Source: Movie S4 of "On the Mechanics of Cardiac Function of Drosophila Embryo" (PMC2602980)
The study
The authors film the beating tubular heart of living Drosophila with a high-speed line-scanning confocal microscope and analyse how its wall and valve regions move. The heart is two rows of cardiac cells forming a tube: a wider posterior part (heart proper) and a narrower anterior part (aorta). The paper places an aortic valve between them and three pairs of ostia cells along the heart proper.

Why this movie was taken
The authors also looked at mutant lines. This is a larva carrying the VEGF receptor allele Vegf c2195; the embryonic heart of the same allele is in another movie. Green is fluorescence; the marker is not stated for this movie (probably the nuclear GFP in cardiac cells, Toll-nGFP, used elsewhere in the paper, but this is unsure). Single view, one optical plane with a wide pinhole, dorsal side towards the lens, 25°C. Frames are 25 ms apart, 7.8 s in total. Scale bar 20 µm. No structures are labelled and the orientation is not stated.

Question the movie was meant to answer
How do the different regions of the heart tube move, and with what timing relative to each other, in a larva of this genotype?

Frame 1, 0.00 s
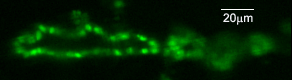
This larva's heart is a muscular tube built from two facing rows of cardiac cells that enclose a single lumen. In Drosophila generally, each cardiomyocyte contracts around the lumen, pacing is myogenic, and hemolymph enters the posterior heart proper through the ostia while the wall relaxes, then is driven forward through the narrower aorta. The ostia and the aortic valve decide whether squeezing produces directed flow, so the order in which regions move matters. The movie tests that order in a larva carrying a VEGF receptor allele. The fly's receptor of this family, Pvr, is best known in blood cells, but larval hearts also need it to form the two valve cells between heart chamber and aorta (PMC13156796). A valve defect is therefore plausible here, but there is no larval control to show one.

At this moment the two walls stand apart around a long dark lumen, roughly 90 µm long, with wall centres about 15 µm apart in the wide part and 8 µm in the narrow part. This segment is probably relaxed or filling, though one frame cannot fix the phase. The bright spots strung along both walls would fit nuclei or other label concentrated in cardiac cells. The walls converge at both ends; the end beside the blurred tissue could be a valve, an ostial region or simply the tube leaving the focal plane. In the study's embryo hearts the wide chamber is heart proper and narrows toward the aorta, so the blurred tissue probably lies on the aortic side, but nothing here labels it.

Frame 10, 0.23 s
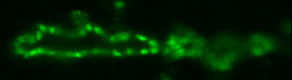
The heart is resting between contractions, with its wall relaxed and held open. Over almost a quarter of a second, the two rows of cardiac cells keep their spacing, the lumen stays open along its length, and the labelled spots in the wall hold their positions to within frame-to-frame flicker. No region has started to contract, so there is no timing between regions to read yet.

This favours diastole over the filling phase I left open earlier: a chamber still filling should widen, and this one has a steady width. In Drosophila hearts generally, the relaxed tube is held open by elastic recoil and by the alary muscles that suspend it, while the myocytes wait for the next pacemaker depolarisation. That is probably the situation here. The pinched end beside the blurred tissue also keeps its shape, so it shows no valve-like opening or closing. A heart stopped in diastole would look the same until a beat appears.

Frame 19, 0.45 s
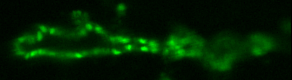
The heart has left diastole, and contraction begins locally in the segment next to the blurred tissue. The cardiac cells of one wall edge inward first, faintly by about 0.35 s. The opposite wall then follows, and most of the closing happens between 0.38 and 0.45 s, until the two rows nearly meet and the lumen there is a thin slit. The wider chamber beyond stays open, so the regions are not contracting in unison. This rules out the arrested heart I left open.

A cell or tissue fragment beside this segment shifts a micron or two toward the heart, so the contraction probably tugs on attached tissue.

Probably an action potential has reached these myocytes first, with the rest to follow as excitation spreads through gap junctions. Alternatively, this could be a valve or ostial region closing ahead of the chamber. With orientation unknown, it cannot yet be called forward or reverse pumping.

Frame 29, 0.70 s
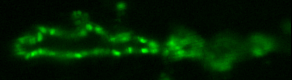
The segment beside the blurred tissue completes its contraction and relaxes. Its two rows of cardiac cells close a little further by 0.50 s and hold there until about 0.57 s. They part from 0.62 s, slightly earlier next to the wide chamber, and the lumen is clearly open again by 0.70 s. The neighbouring tissue fragment drifts partly back outward, consistent with elastic attachment.

In muscle generally, such a hold lasts while cytosolic calcium stays high; SERCA then pumps it back into the sarcoplasmic reticulum, cross-bridges release, and elastic recoil reopens the tube. That probably applies here.

The wide chamber did not narrow, which weakens my expectation that contraction would spread into it. The half nearest the segment instead swelled by roughly 0.7 µm, most at about 0.6 s, and partly shrank back as the segment reopened. Hemolymph squeezed out of the segment into a relaxed chamber would do this, though flow is not visible. Local valve-like or ostial closure now looks more plausible, but conduction block could look the same. Without a control, none of this can be attributed to the Vegf receptor allele.

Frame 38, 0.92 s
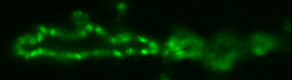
The contracting segment finishes relaxing and the heart returns to diastole. Next to the blurred tissue, the two rows of cardiac cells part a little more until about 0.77 s, by well under a micron to about a micron, then hold their spacing to 0.92 s. Most of the reopening was therefore quick, with a short slow tail. That would fit the last cross-bridges releasing as calcium falls while elastic recoil fades near resting length, though neither is measured here.

The wide chamber still has not narrowed, more than half a second after its neighbour began to contract. Excitation passing through gap junctions over tens of microns should have arrived long before, so a merely delayed wave now looks unlikely. Local valve-like or ostial closure, conduction block, or motion along the viewing axis remain possible. No second contraction has begun, so the beat interval is unknown, and so is whether this local pattern repeats.

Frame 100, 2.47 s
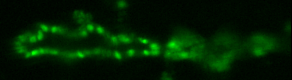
The heart beats twice more, and the wide chamber now takes part, so a local closure alone cannot explain the motion. In the first beat the cardiac cells beside the blurred tissue draw together at about 1.28 s and are tightest near 1.38 s, while the chamber swells slightly. The chamber then narrows abruptly at about 1.40 s and loses about a third of its width nearest the segment by 1.53 s, mostly because one wall bends inward; by then the segment is already parting. The second beat repeats the order at about 2.04 and 2.12 s, and both regions are largely open by 2.47 s. The two beats start about 0.75 s apart.

My earlier case against spreading contraction, and for block, therefore does not hold for these beats. A lag of about 0.12 s, then 0.08 s, fits excitation passing from cell to cell away from the blurred tissue, though electrical activity is not measured. In both beats the far end of the chamber opens as the middle narrows, and its tip moves outward by 1.5-2 µm, probably under pressure from hemolymph squeezed toward it. Stronger bending of one wall may reflect uneven tethering or the oblique optical plane. Pumping direction remains unknown.

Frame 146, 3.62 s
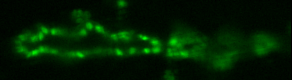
The heart rests open, then beats once more with the segment beside the blurred tissue still leading, but by less. Both regions stay relaxed through about 2.97 s. The cardiac cells next to the blurred tissue are half closed at 3.03 s and the wide chamber at 3.09 s, so the lag has shrunk to about 0.06 s. The two regions then reopen together near 3.33 s, whereas the segment reopened first in the beat at 1.3-1.65 s. This beat comes about 1.0 s after the last, so the interval is not fixed.

The chamber's two ends do the opposite of its middle. From about 3.07 to 3.2 s, exactly as the chamber narrows, the pinched end spreads by about 2 µm and the far tip moves outward by about 3 µm. Probably hemolymph squeezed from the middle stretches both ends. The pinched end could be a valve yielding to that pressure: in fly larvae, the valve cells seal the lumen in diastole and open it in systole (PMC11925464). Lengthwise pulling by neighbouring segments, or tilt through the optical plane, could look alike, and the pinched cells are still partly apart in the rest that follows. Flow is not visible, so pumping direction stays open.

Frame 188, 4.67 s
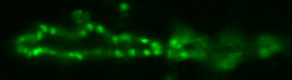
The heart completes one more beat and returns to diastole, and the two regions now contract almost together. Its cardiac cells are relaxed through about 3.83 s. Those next to the blurred tissue are half closed at 3.87-3.91 s and the wide chamber at 3.92 s, about 0.85 s after the previous beat. A lag of 0.05 s or less, only one or two frames, gives little support for a wave travelling slowly away from the blurred tissue.

The order of relaxation has reversed. The chamber is narrowest at 4.05 s and half reopened by 4.17 s, while the segment goes on tightening to about 4.12 s and reopens at 4.25 s. The segment may stay active longer, or be activated nearly last; load could also delay its reopening.

The far end again moves outward, by about 3 µm, and is back by about 4.3 s. The pinched end does not spread this time: its two cells, slightly apart before the beat, come together as the segment closes. This weakens my idea of a valve yielding to pressure, unless the end was already open. By 4.33 s the tube is open and stays so. A gap in the blurred tissue grows clearer from about 4.0 s into the rest without narrowing in time with the beat, which suggests a slow body or focal shift; the gap may be lumen of a continuing tube.

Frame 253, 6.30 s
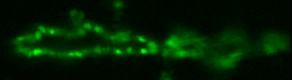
The heart beats twice here, and in the first of these beats the wide chamber no longer follows its neighbour. The cardiac cells rest until about 4.83 s. The chamber is half closed at 4.90 s, and the two cells of the segment nearest the pinched end only at about 4.96 s. Those pinched cells part by about 2 µm at 4.90-4.98 s, just as the chamber narrows, and come together again as the segment tightens to about 5.12 s. The chamber reopens first, at 5.15 s, and the segment at 5.23 s. In the second beat the segment leads slightly, half closed at 5.72 s against 5.76 s for the chamber, but again reopens later. The pinched end parts by about 1 µm at 5.85-5.95 s and rejoins by 6.08 s. The beats start about 0.85 s apart.

The first beat runs like the study's normal embryo heart, where the neck opens as the chamber squeezes and closes roughly 0.1 s later. This revives the idea that the pinched end yields like a valve to hemolymph pressure. A lead that vanishes and returns is hard to explain by a single fixed starting site beside the blurred tissue; the pacing site could shift, or both regions could be excited almost at once. Dissected larvae are known to show periods of retrograde flow (PMC11925464), but flow is not visible here, and tilt through the focal plane could mimic the parting. The blurred tissue shows no matching constriction.

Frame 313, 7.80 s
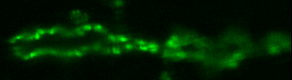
The heart beats at about 6.5 s, rests from about 6.95 to 7.50 s, and begins another beat that the recording cuts off. In the first beat the cardiac cells next to the blurred tissue are half closed at 6.52 s and the wide chamber at 6.58 s; in the second, these times are 7.54-7.57 s and 7.59 s. The segment therefore leads by 0.06 s or less, too little to show clear spread from one region to the other. The chamber again recovers first: it is half reopened at 6.80 s and the segment only at about 6.95 s. At 7.80 s the chamber is widening while the segment is still tightening.

The far end of the chamber opens in both beats, within a frame of the chamber narrowing, and its tip moves outward by roughly 3 µm. Hemolymph displaced by contraction is probably pushing it apart, perhaps through a valve-like junction. Pulling by unseen neighbouring muscle is an alternative, and dimming of the cells joining the walls means tilt through the focal plane could mimic an opening. The pinched end stays shut in the first beat, then parts briefly at about 7.6 s and is closed again by 7.70 s, so its opening is not reliable. Pumping direction, anatomical identity and any effect of the Vegf receptor allele remain undetermined.

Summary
This heart segment is a tube of two facing rows of cardiac cells. It rests open, and each beat draws the rows together; recoil probably then reopens them. The narrow segment beside the blurred tissue closes nine times, tightest near 0.55, 1.4, 2.1, 3.1, 4.1, 5.1, 5.95, 6.75 and 7.8 s (the last unfinished). Beats start 0.75-1.05 s apart, about 67 per minute.

In the first beat only this segment contracted, and the near half of the wide chamber swelled slightly. In the eight later beats the chamber narrowed too, most where it meets the segment. Each time, its far end opened within a frame or two of the narrowing and its tip moved outward by 1.5-3.5 µm. The pinched end beside the blurred tissue parted clearly at 3.1, 4.9, 5.9 and 7.6 s, but not in the other beats. The blurred tissue shows a gap that fades and returns over seconds, with no narrowing in time with the beat.

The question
The movie answers it partly. The narrow segment leads the wide chamber by about 0.12 s at 1.3 s, 0.08 s at 2.0 s and 0.06 s at 3.0 s. After that the lead is 0.06 s or less, and at 4.9 s it is absent, with the chamber if anything first. The order of recovery changes as well: the segment reopens first at 1.5 s, both reopen together near 2.4 and 3.3 s, and from 4.2 s the chamber reopens first by 0.05-0.15 s. The far end opens with the chamber, not after it. In the study's normal embryo, the chamber contracts first and the neck opens, then closes roughly 0.1 s later; the embryo of this allele does the same. The larva's early beats run the other way if the blurred tissue lies on the aortic side, as the layout suggests. Valve, ostia, aorta and heart proper are not labelled, and flow is not visible, so pumping direction cannot be settled. Without a control larva, the timing cannot be attributed to the Vegf receptor allele.

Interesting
1. The timing between regions drifts during the movie, from a clear lead of the narrow segment to near-simultaneous contraction with late relaxation of that segment. A shift of the pacing site is one explanation; a focal or body shift that brings other cells into the plane is a rival. Dissected larvae show periods of retrograde flow (PMC11925464). Confidence is moderate to high for the drift, low for its cause. Calcium imaging of the whole tube, in mutant and control larvae, would test it.

2. The first beat did not recruit the chamber, which swelled by roughly 0.7 µm instead. A similar swelling preceded the chamber's own contraction at 1.4 s. Hemolymph pushed from the segment into a still relaxed chamber would explain both, with intermittent conduction explaining the missing contraction. Confidence is moderate for the motion, low for its cause. Tracking injected particles together with calcium would test it.

3. The pinched end opens during contraction in some beats only. In larvae the valve cells seal the lumen in diastole and open it in systole, and the Pvr receptor is needed to form them (PMC11925464, PMC13156796). An unreliable valve in this genotype is therefore an attractive idea, but a shifting focal plane would also make opening appear irregular. Confidence is low. A valve cell marker and deeper optical sections, with control larvae, would test it.

